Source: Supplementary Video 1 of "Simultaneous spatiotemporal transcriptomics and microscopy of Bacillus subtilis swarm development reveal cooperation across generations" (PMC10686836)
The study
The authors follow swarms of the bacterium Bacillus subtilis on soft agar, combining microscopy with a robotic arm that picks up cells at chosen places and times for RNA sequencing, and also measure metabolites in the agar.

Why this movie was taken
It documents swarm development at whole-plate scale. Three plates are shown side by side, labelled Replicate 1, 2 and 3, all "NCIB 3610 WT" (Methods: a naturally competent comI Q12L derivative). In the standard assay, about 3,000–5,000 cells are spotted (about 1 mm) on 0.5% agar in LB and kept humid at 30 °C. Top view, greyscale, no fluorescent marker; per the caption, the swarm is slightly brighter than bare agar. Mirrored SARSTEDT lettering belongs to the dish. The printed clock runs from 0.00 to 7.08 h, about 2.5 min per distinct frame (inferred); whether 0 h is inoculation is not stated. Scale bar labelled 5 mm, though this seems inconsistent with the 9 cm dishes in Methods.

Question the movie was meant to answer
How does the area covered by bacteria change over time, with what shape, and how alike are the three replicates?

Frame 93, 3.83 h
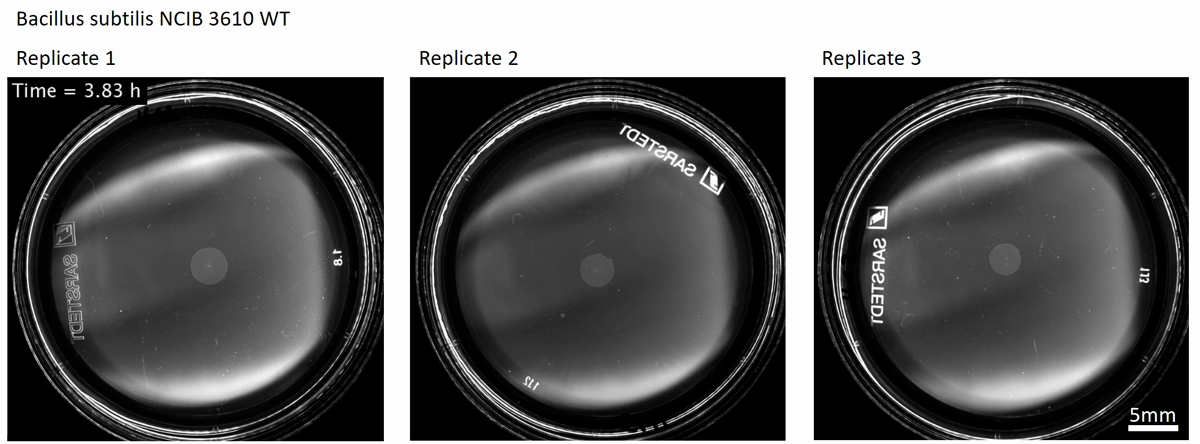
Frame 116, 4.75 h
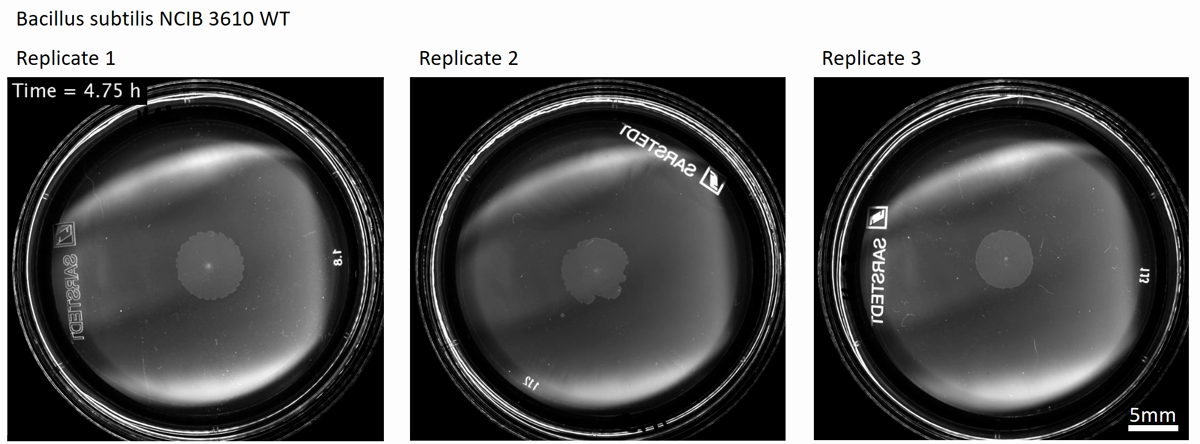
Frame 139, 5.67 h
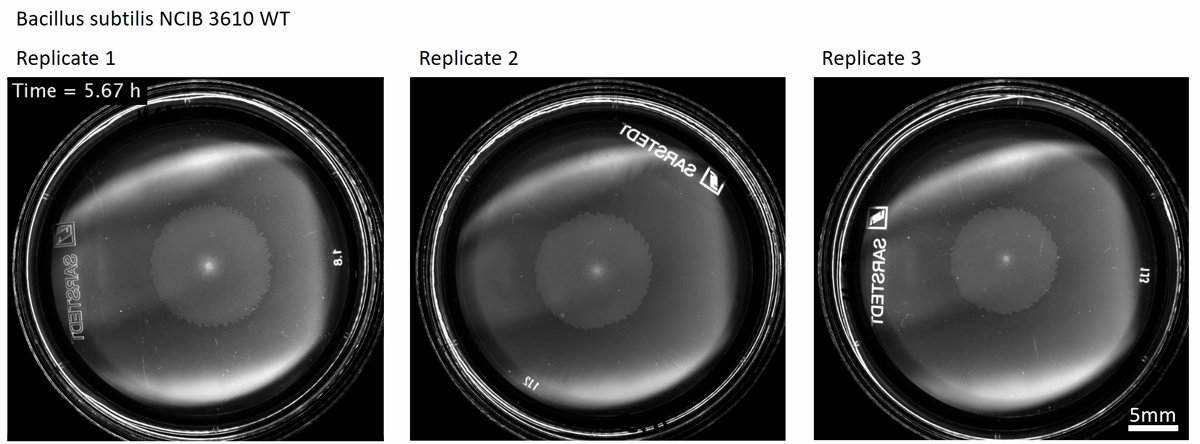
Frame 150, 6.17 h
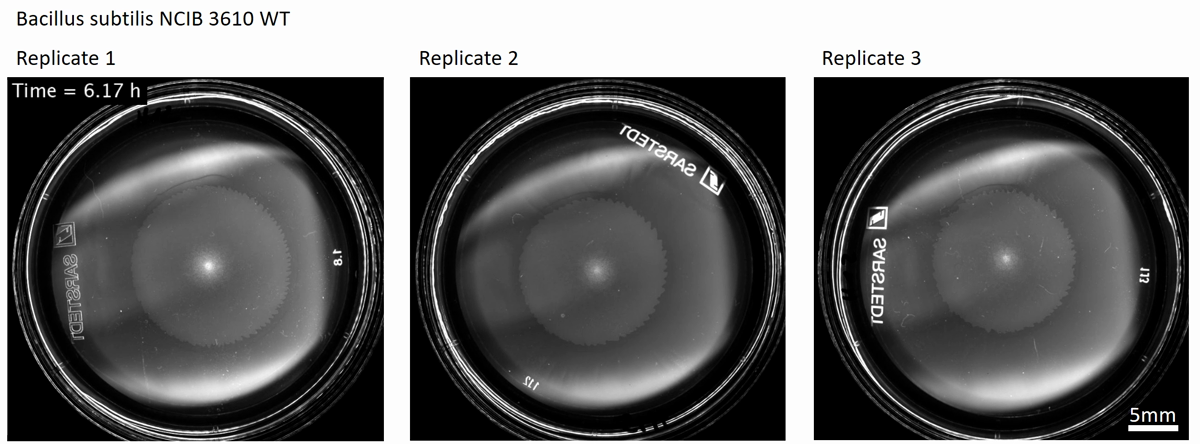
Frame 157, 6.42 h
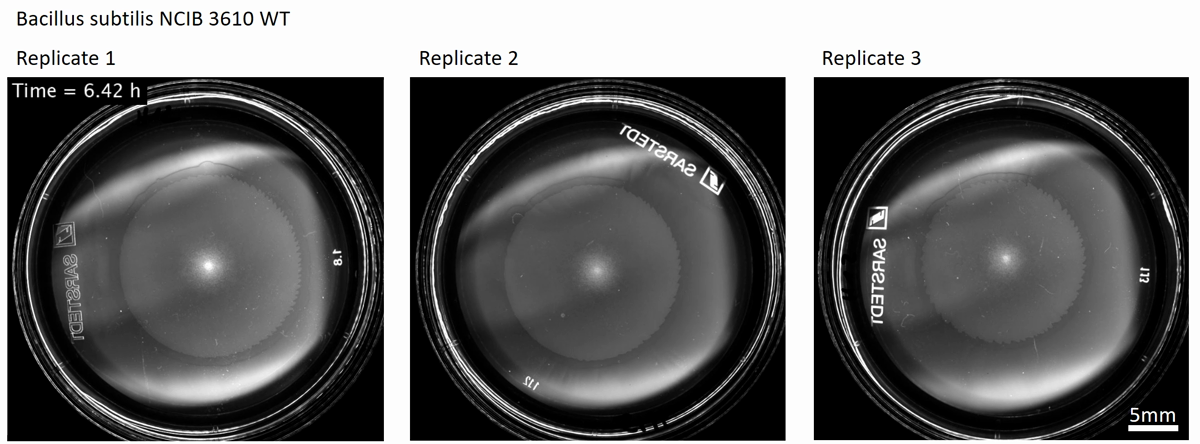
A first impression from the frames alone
Front accelerates continuously: area grows near-exponentially over most of the plate. Seen: after about 3.8 h area doubles roughly every 32 min, slowing to about 36-45 min, with no settling to a constant front speed and nearly constant layer brightness for much of this. Inference: cells or fluid produced throughout the disc, not only in a fixed-width rim, push the edge outward. A fluid-based alternative is that the whole population draws water osmotically from the agar, so film volume grows in proportion to cell number. That would require interior cells to stay active over millimetres to centimetres.

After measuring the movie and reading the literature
Swarm edge keeps accelerating as it spreads
On all three plates the edge of the bacterial swarm moves faster as the swarm grows, which the source paper already fits with an exponential curve; a steadily growing 1-2 mm rim cannot by itself give this curve, but the movie cannot say which part of the swarm drives it.

No test in this movie identifies the cause of the acceleration, and one test overturned my earlier estimate of a 12 mm productive rim. That is stated first because it limits everything below.

What is seen is solid. On 3 of 3 plates the swarm front speeds up. The clock is even until it stalls at 7.08 h, and two segmentations agree to 2-6%. Area doubles in about 31-32 min until about 5.3 h, slowing to about 39 min by 6.1-6.8 h. Constant speed is excluded, with misses near 5 px. With the 9 cm dish as scale, which is inferred because the printed bar looks wrong, speed rises from 3.3 to 12.7 mm/h.

It is not new. The paper fits the boundary with an exponential and plots it in Extended Data Fig. 9. The same curved edge runs through its heat maps, including Supplementary Figs S1 and S2. I found no cause stated in the passages searched.

The inference is that cells or fluid throughout the disc push the edge. This is compatible but unproven. A whole disc at constant rate fails on 3 of 3 plates. A whole disc with a falling rate fits best of those compared over the full window (0.16-0.23 px). A front that gains speed steadily with time, needing no interior supply, also fits well (0.32-0.36 px) and beats a fixed broad rim (0.46-0.48 px). The rim width drifts from 9 to 14 mm with the window chosen. What does survive is negative: a 1-2 mm rim at constant rate and density fits none of the three plates and would need doublings of about 5-11 min.

Brightness is mixed evidence. The layer at half radius is steady, but the step at the edge fell by about 20-30% before partly recovering, while the front accelerated. That leans toward a changing front. The paper's maps show density rising with time in its own swarms. Uncalibrated brightness settles neither.

I give about 45% to supply by a broad growing population, 35% to a front changing with age, and 15% to a fluid film.

The nearest other papers describe constant speeds of about 2 mm/h: Hamouche et al. for dendrites on synthetic medium, and Srinivasan et al. measured over minutes. These LB plates differ from both, but strain, medium and time span differ too. Removing the interior, or mapping division against radius, would decide it.

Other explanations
1. The front itself speeds up with swarm age (surfactant, wetting, thinner edge), without interior supply. About 35%. FOR: speed linear in time fits to 0.32-0.36 px and forecasts well on 3 of 3; edge step dims during the acceleration. AGAINST: the layer behind the edge does not thin in step with a threefold speed rise. Speed tracks radius better than clock time, but swarm age and radius are confounded.

2. Osmotic fluid film growing with total cell number. About 15%. FOR: same area law. AGAINST: nothing measured; film thickness is not visible.

3. Growing rim of 1-2 mm at constant rate and density as sole source. Under 3%. AGAINST: misfits 3 of 3 plates. A narrow rim whose rate or density changes with time is not excluded; it belongs to rival 1.

4. Timing, duplicate-frame or segmentation artefact. Under 2%. AGAINST: even clock to 7.08 h, two agreeing segmentations.

Within the broad-supply account, a whole disc at constant rate is rejected on 3 of 3 plates (1.07-1.10 px; forecast miss 5.7-5.9 px).

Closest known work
NEAREST: PMC10686836 (source; opened, passages and figures). Same assay, exponential boundary already fitted and plotted. What remains: a late departure from a pure exponential on 3 of 3 movie plates, and the misfit of a constant 1-2 mm rim.

PMC5296600 (Hamouche 2017; opened, passages). Growth markers limited to dendrite tips (1-2 mm) on synthetic medium, constant 1.6-2 mm/h; says LB swarming is also constant-rate, citing earlier work. Differs: LB discs here accelerate about threefold or more. This does not refute tip growth in their dendrites.

PMC6491038 (Srinivasan 2019; opened, passages). B. subtilis swarm at constant 2 mm/h, measured over 10-20 min; infers halted interior division. Differs in strain and time span; slow acceleration could be missed.

PMC4616241 (opened, passages). F29-3 expands slowly for 4 h, then about 1 mm/h; added surfactin speeds swarming, which supports rival 1.

PMC4613199 (opened, passages). Film flow and fluctuating edge speed, no long-term radius law in the passages read.

PMC6347673 (number from memory): not in the open collection, so earlier work there is unchecked.

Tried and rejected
Fixed 11-12 mm rim as a measured width: withdrawn, beaten on 3 of 3 plates over 3.83-6.75 h and window-dependent. Over 3.83-6.0 h it does tie (0.14-0.18 px), so the data are window-sensitive.

Idle core of fixed size plus a growing band: 0.43-0.48 px over the full window, forecast miss 3.2-3.7 px.

Power law, quadratic and exponential plus offset all fit well, so curve fitting does not identify a mechanism.

Lobed plate 2: about 17-22% of sectors are slow at 4.0-4.4 h while relative area growth stays within about 7% of plate 1, but its perimeter is 9-17% longer than a circle, and this is 1 plate. Inconclusive.

Integrated brightness as biomass: doubling about 30-31 min to 6.1 h on plates 1 and 2, 28-36 min on plate 3, later 34-42 min; uncalibrated, not used.

